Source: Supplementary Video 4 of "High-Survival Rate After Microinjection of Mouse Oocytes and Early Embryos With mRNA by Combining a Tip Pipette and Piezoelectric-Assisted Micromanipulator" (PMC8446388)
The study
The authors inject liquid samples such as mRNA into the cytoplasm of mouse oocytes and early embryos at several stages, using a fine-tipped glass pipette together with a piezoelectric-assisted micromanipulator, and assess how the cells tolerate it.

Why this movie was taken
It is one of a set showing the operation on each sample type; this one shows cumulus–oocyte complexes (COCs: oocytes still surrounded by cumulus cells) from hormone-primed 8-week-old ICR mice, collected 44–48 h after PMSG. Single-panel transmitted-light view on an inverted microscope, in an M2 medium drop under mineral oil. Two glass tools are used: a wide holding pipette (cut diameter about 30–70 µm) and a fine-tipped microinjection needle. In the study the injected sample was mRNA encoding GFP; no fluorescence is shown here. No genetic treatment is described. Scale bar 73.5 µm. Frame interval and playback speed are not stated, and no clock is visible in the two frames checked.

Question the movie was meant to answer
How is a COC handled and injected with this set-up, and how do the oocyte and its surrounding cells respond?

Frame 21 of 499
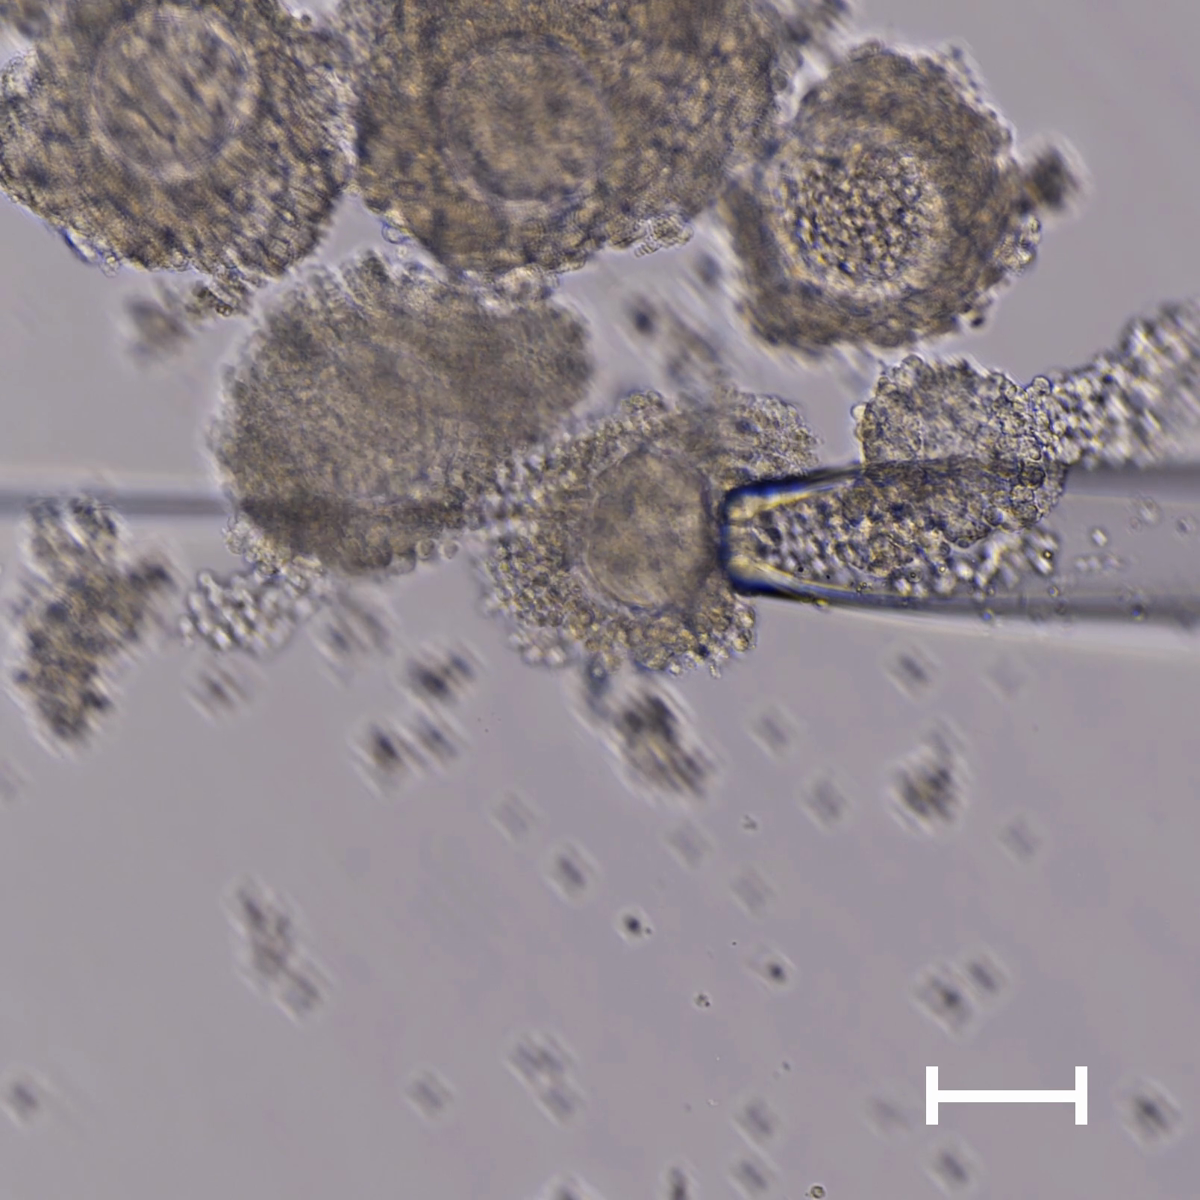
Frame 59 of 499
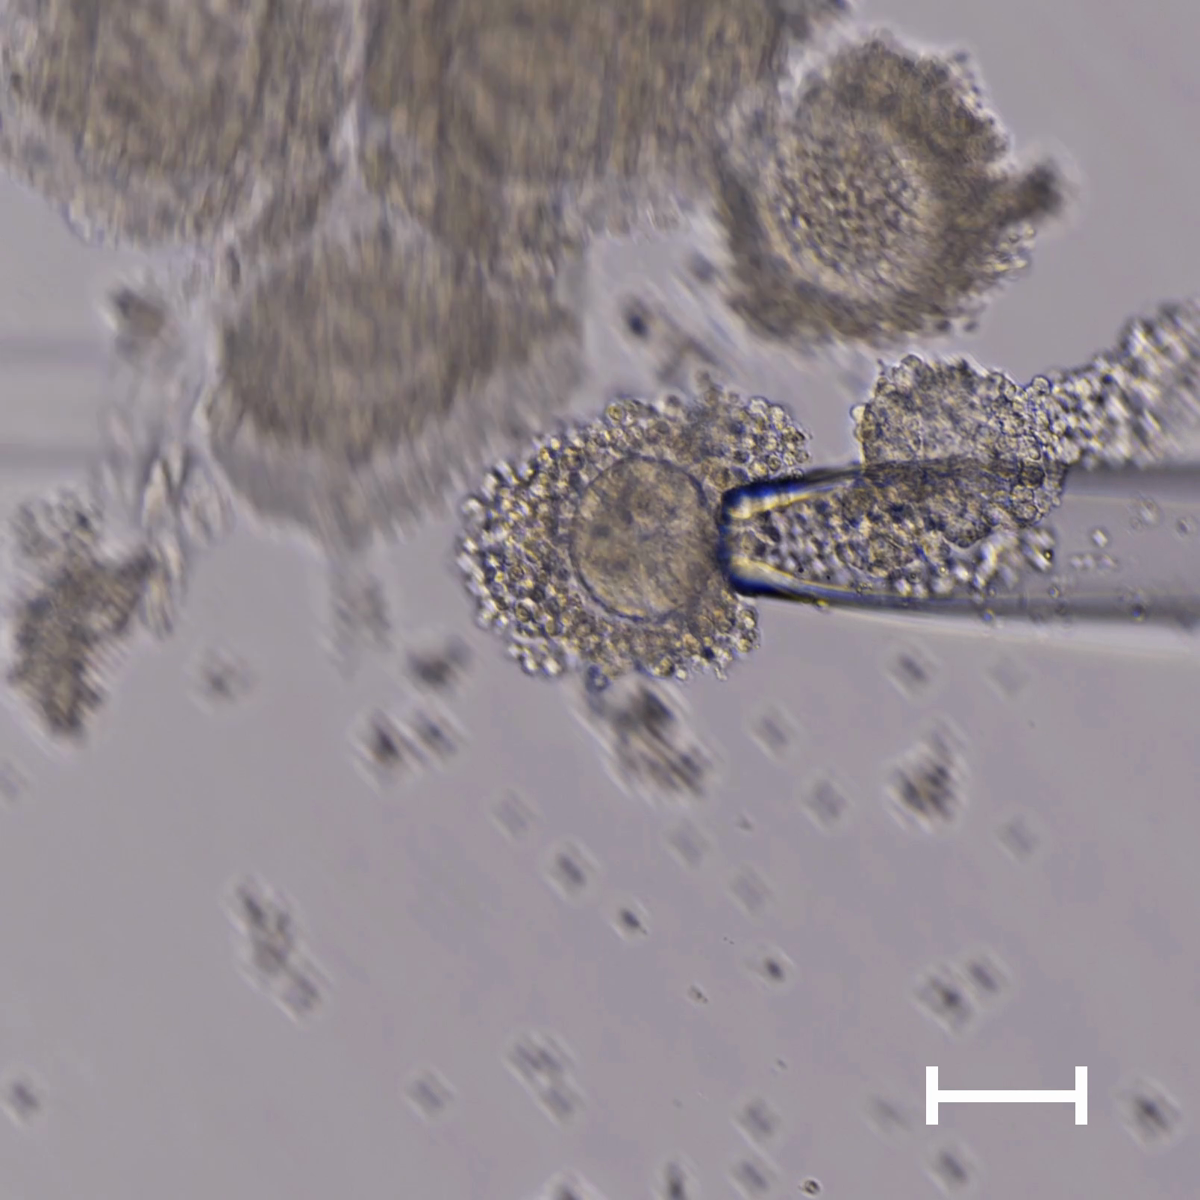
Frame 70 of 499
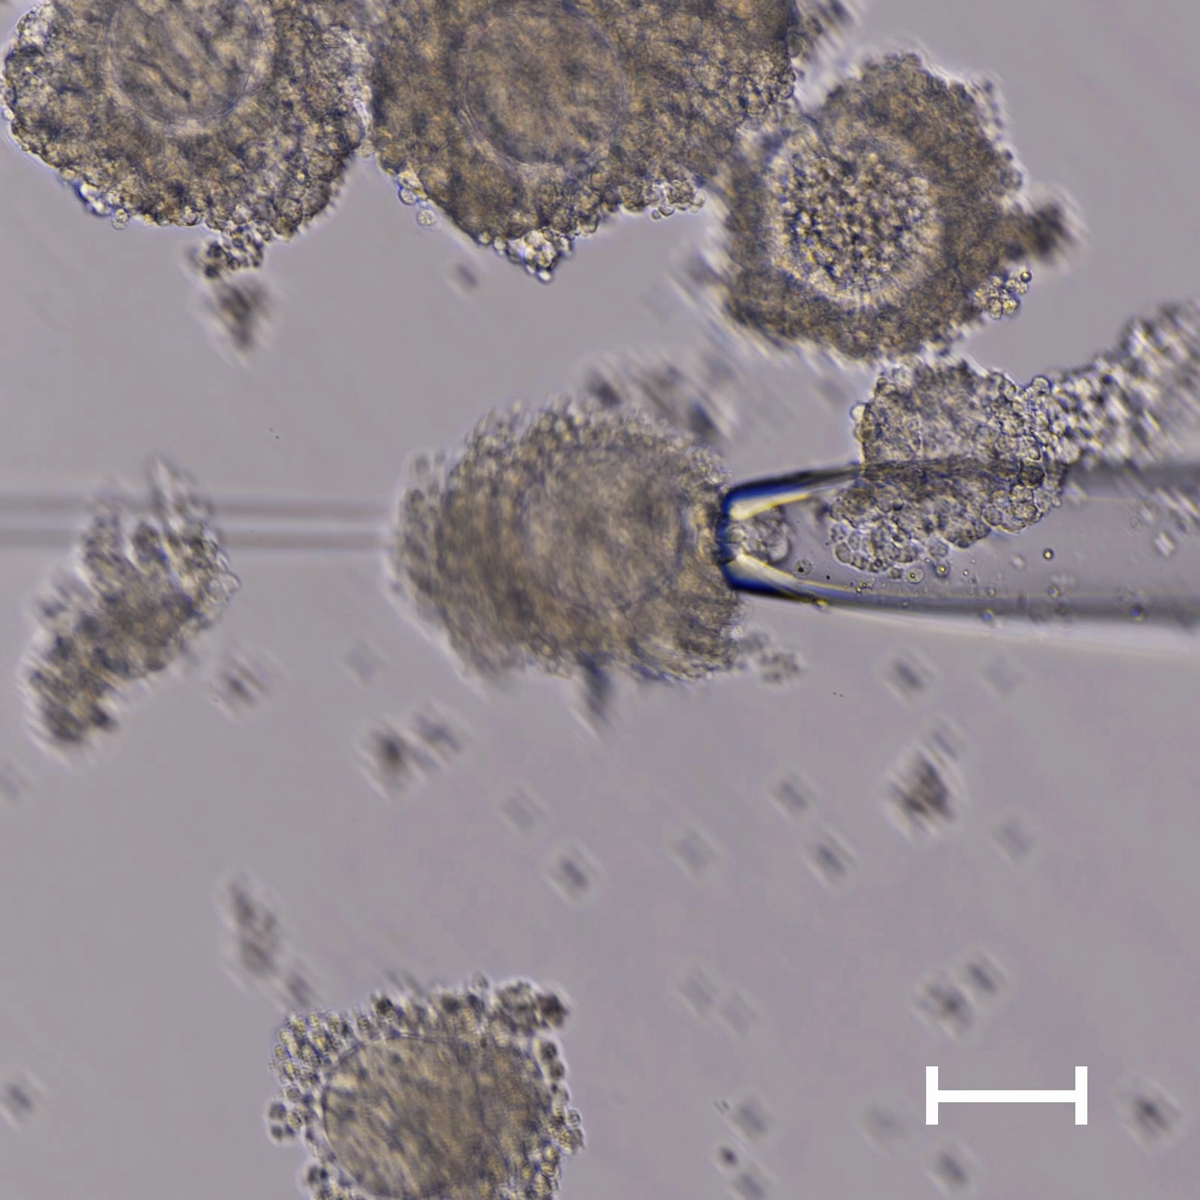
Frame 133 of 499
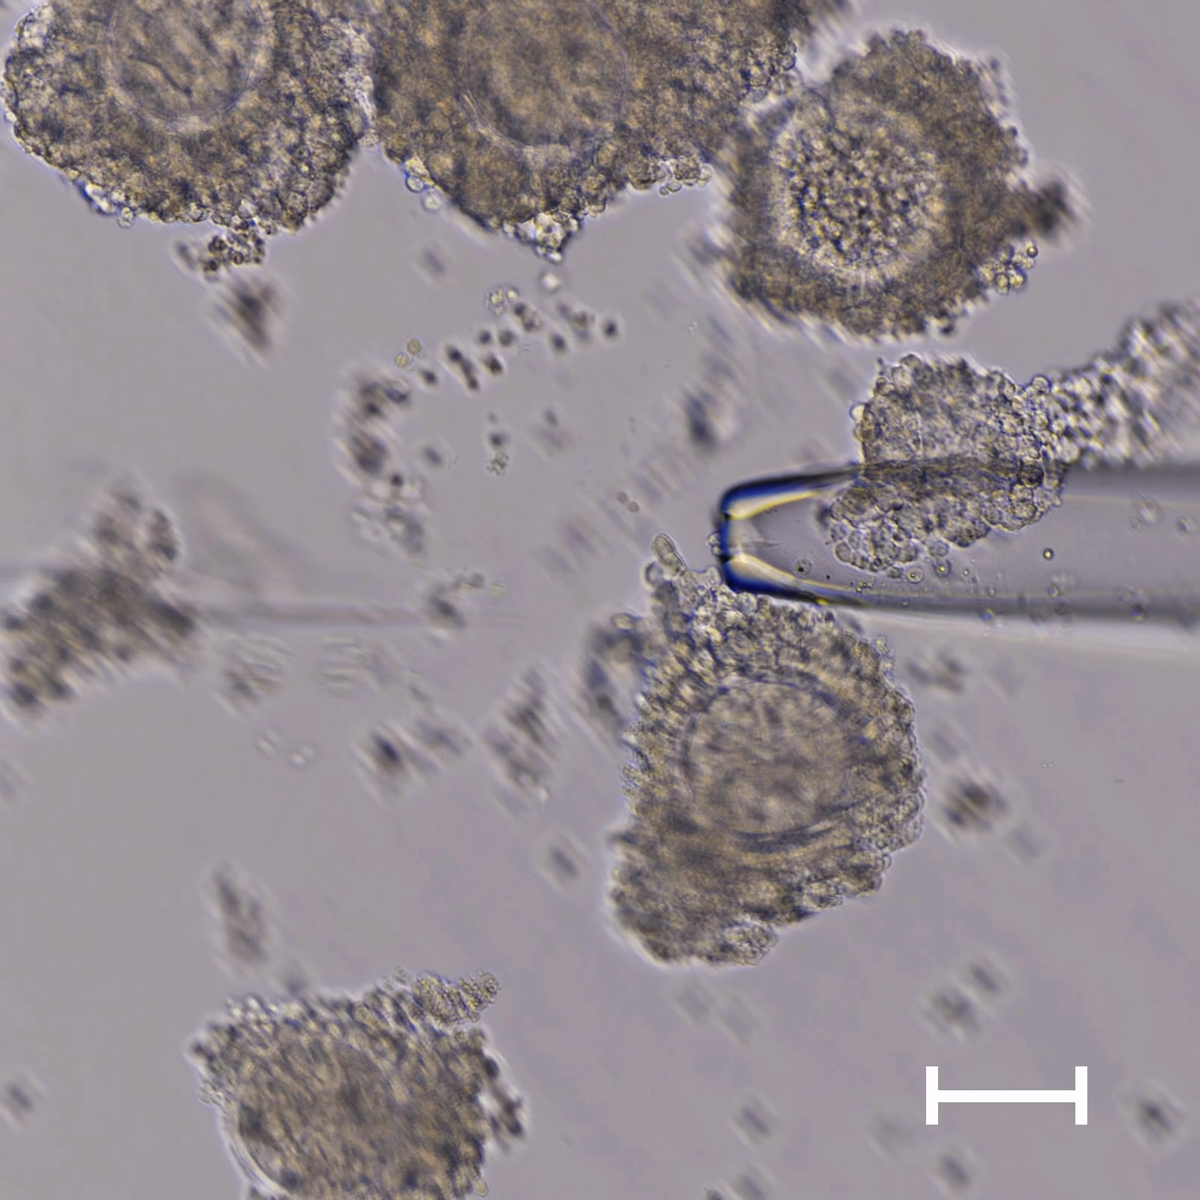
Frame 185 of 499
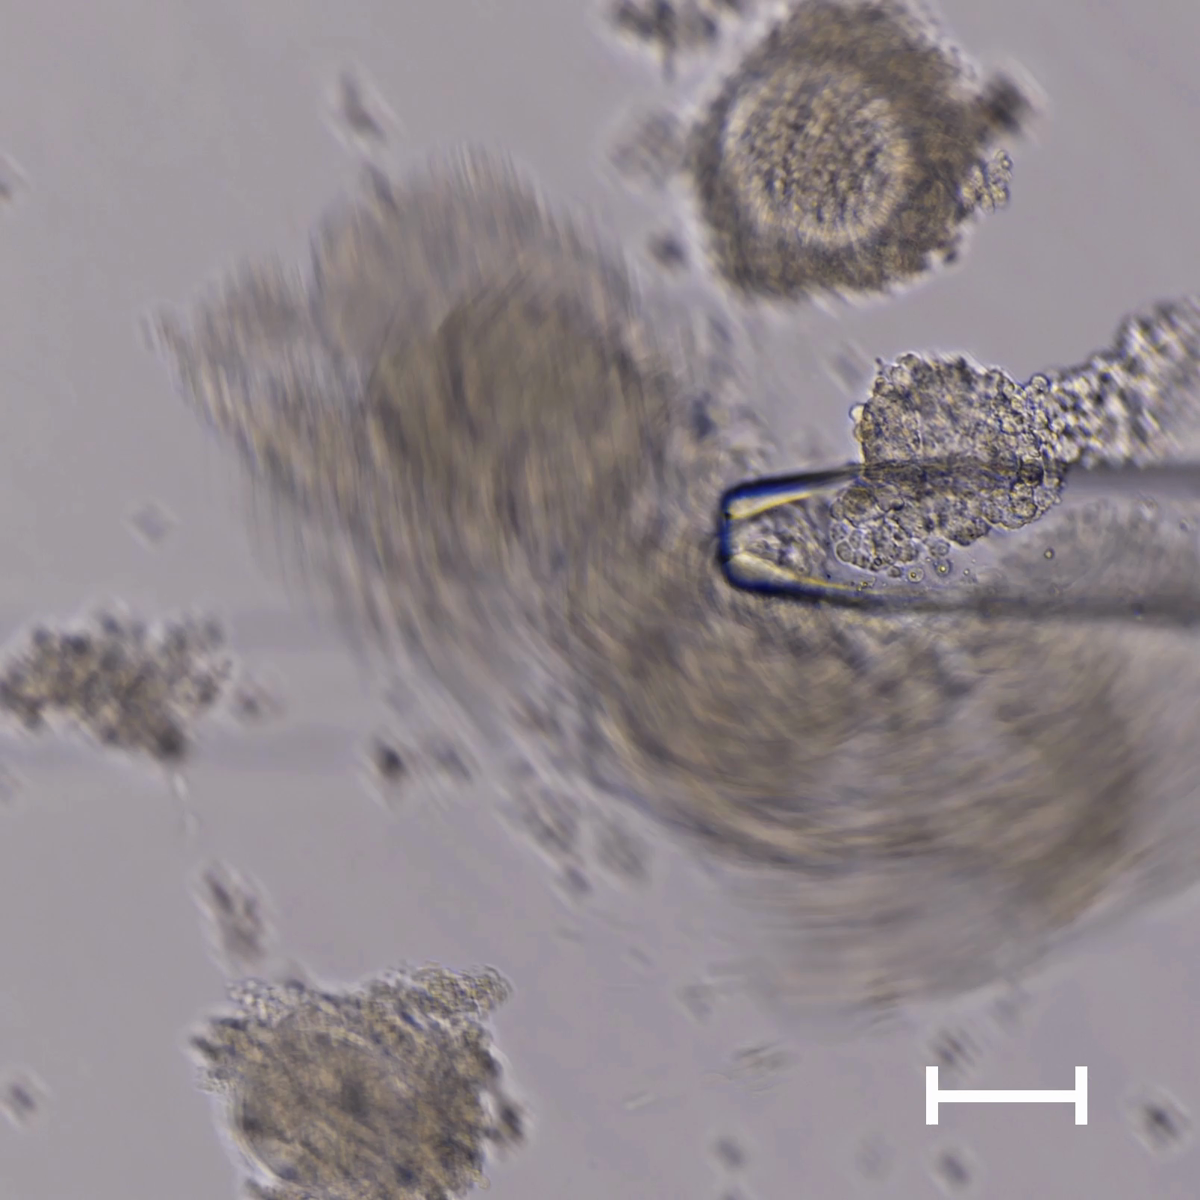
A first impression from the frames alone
The dented oocyte rounds up while the needle shaft is still in place, except when it is pushed without support. Seen: the first oocyte is narrow and notched at 29–43 and nearly round at 57. The fifth is kinked at 441–455 and rounder at 469, with the shaft still in line both times. When the same fifth oocyte was pushed while sliding across the pipette, it showed no such rounding and recoiled only as the shaft withdrew. Inference: shape recovery under a nearly fixed needle could be an optical readout of puncture through an opaque coat. Viscoelastic relaxation of cortex and zona, or a small tip retreat, would look similar. The control is imperfect because the unbraced oocyte was hardly dented.

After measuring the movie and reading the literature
Dented egg springs back as needle goes in
In one of two measured mouse eggs still wrapped in cumulus cells, the dented egg partly recovered its shape in a single-frame jump while the needle was not being withdrawn, but about half of its rounding, and most of that in the second egg, came as the needle was drawn back.

The tests that would prove puncture are missing: the movies contain no piezo trigger, no braced push without pulses and no per-cell fluorescence. What follows separates what is seen from that untested cause.

A mouse oocyte pressed by a needle against a holding pipette behaves like a soft ball in an elastic shell. It should spring back when the tip breaks through or when it is pulled away. The reader's stills mix the two. Using a cell clump stuck to the shaft as a ruler, I found in complex 1 a one-frame recoil of 5.6 px at 40->41 although the shaft moves forward 3.6 px. A further 6.2 px returns by frame 48 with the shaft fixed to within 1.6 px. The shaft then withdraws about 32 px and the remaining 12 px returns. About half of the rounding therefore occurs with the needle in place; frame 57 was compared after retreat.

Complex 5 is weaker. At 458-461 the coat slips back along an advancing shaft, but the oocyte edge changes by only about 2 px net and first moves inward. Most later rounding accompanies withdrawal, although frame 469 matches 455 in shaft position and looks rounder. The count is thus one of two measured complexes, with three others unmeasured. Overall, the edge mostly follows the shaft (r=0.66 and 0.72).

The single 'unbraced' push was clearly compressed at 358-364, and both its recoils coincide with withdrawal. It agrees with the reader's contrast but is one push, partly out of focus and not a proper control.

In the authors' Video 3 of naked GV oocytes, three of three injections examined closely show the dent springing partly back within one to three frames while the needle is visible inside. This was judged by eye. The dent persists until withdrawal in the first two, so recoil is incomplete there too. At least two other bouts were not examined closely. This makes breakthrough recoil the likeliest cause of the step in complex 1; sideways slip of the complex in the same frames and a time cut are not excluded.

The paper describes the manoeuvre, draws the needle inside a round cell in Fig. 4A and says COC injection resembles GV injection, but neither names nor measures recoil. Its own Video 3 is the nearest known case; dimple tracking during injection is known in other cells. I regard this as an ordinary mechanical consequence of injection. Whether the jump reports puncture beneath an opaque coat remains untested.

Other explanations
1) Needle retreat. Explains about half of complex 1 (49-56), most oocyte rounding of complex 5 (461-475) and both unbraced recoils. Excluded for the 40->41 step, where the mark advances. As the main cause: about 10% complex 1, 40% complex 5.
2) Sideways slip or rotation of the complex or coat. Shaft y jumps 7-22 px and coat patches 12-18 px in the same frames. Not excluded; about 20% as the sole cause in complex 1, and the best-seen event in complex 5.
3) Viscoelastic relaxation of zona/cortex at fixed load. Can give the slow 41-48 recovery (6 px, shaft fixed) but not a one-frame step unless time is cut. Sole cause about 5%; contributor about 25%.
4) Edit or refocus. Focus/coat appearance changes at 41 and 458-461, playback speed is unknown; one duplicate frame (64) lies outside these steps. Stationary debris argues against a field change but not a time cut. About 10%.
5) Injected volume rounding the cell: cannot be separated here.

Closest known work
Nearest: PMC8446388 (opened; source). Its Video 3 shows the same recoil in naked oocytes; shape is not measured or named as a readout. PMC6357019 (opened, keyword passages; zebrafish injection review): cites real-time tracking of cell deformation by dimple angle and vision-based force measurement; same idea, different cell, and the passages read do not state recoil under a cumulus coat. PMC9659053 (opened, keyword passages): predicts oolemma rupture from images before piezo-ICSI puncture; not post-puncture recoil. PMC11842578 and PMC12401136 (search abstracts only): microforce puncture detection in zebrafish; piezo drilling and oolemma damage in bovine oocytes. That a loaded membrane springs back on piercing is general knowledge of cell injection. Left as new: only the measured one-frame recoil under a cumulus coat, in one complex.

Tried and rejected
Full-contour width, height and ellipse ratio: rejected where the trace cut off the upper pole (complex 1 before about 49) or followed the wrong rim (complex 5 before about 458); only the left to lower-left edge was used. Automatic left-edge segmentation of Video 3 hit the crop border and was discarded; its areas are confounded, so the Video 3 recoil is by eye. Shaft darkness is ambiguous with focus. Complexes 2-4 had thick coats or little dent and were not measured; complex 2 rounds gradually around 88-112. Frame-step correlation of edge and shaft is r=0.66 (n=34, complex 1) and 0.72 (n=37, complex 5): in general the edge follows the shaft. No further tool calls remained to measure the other bouts.

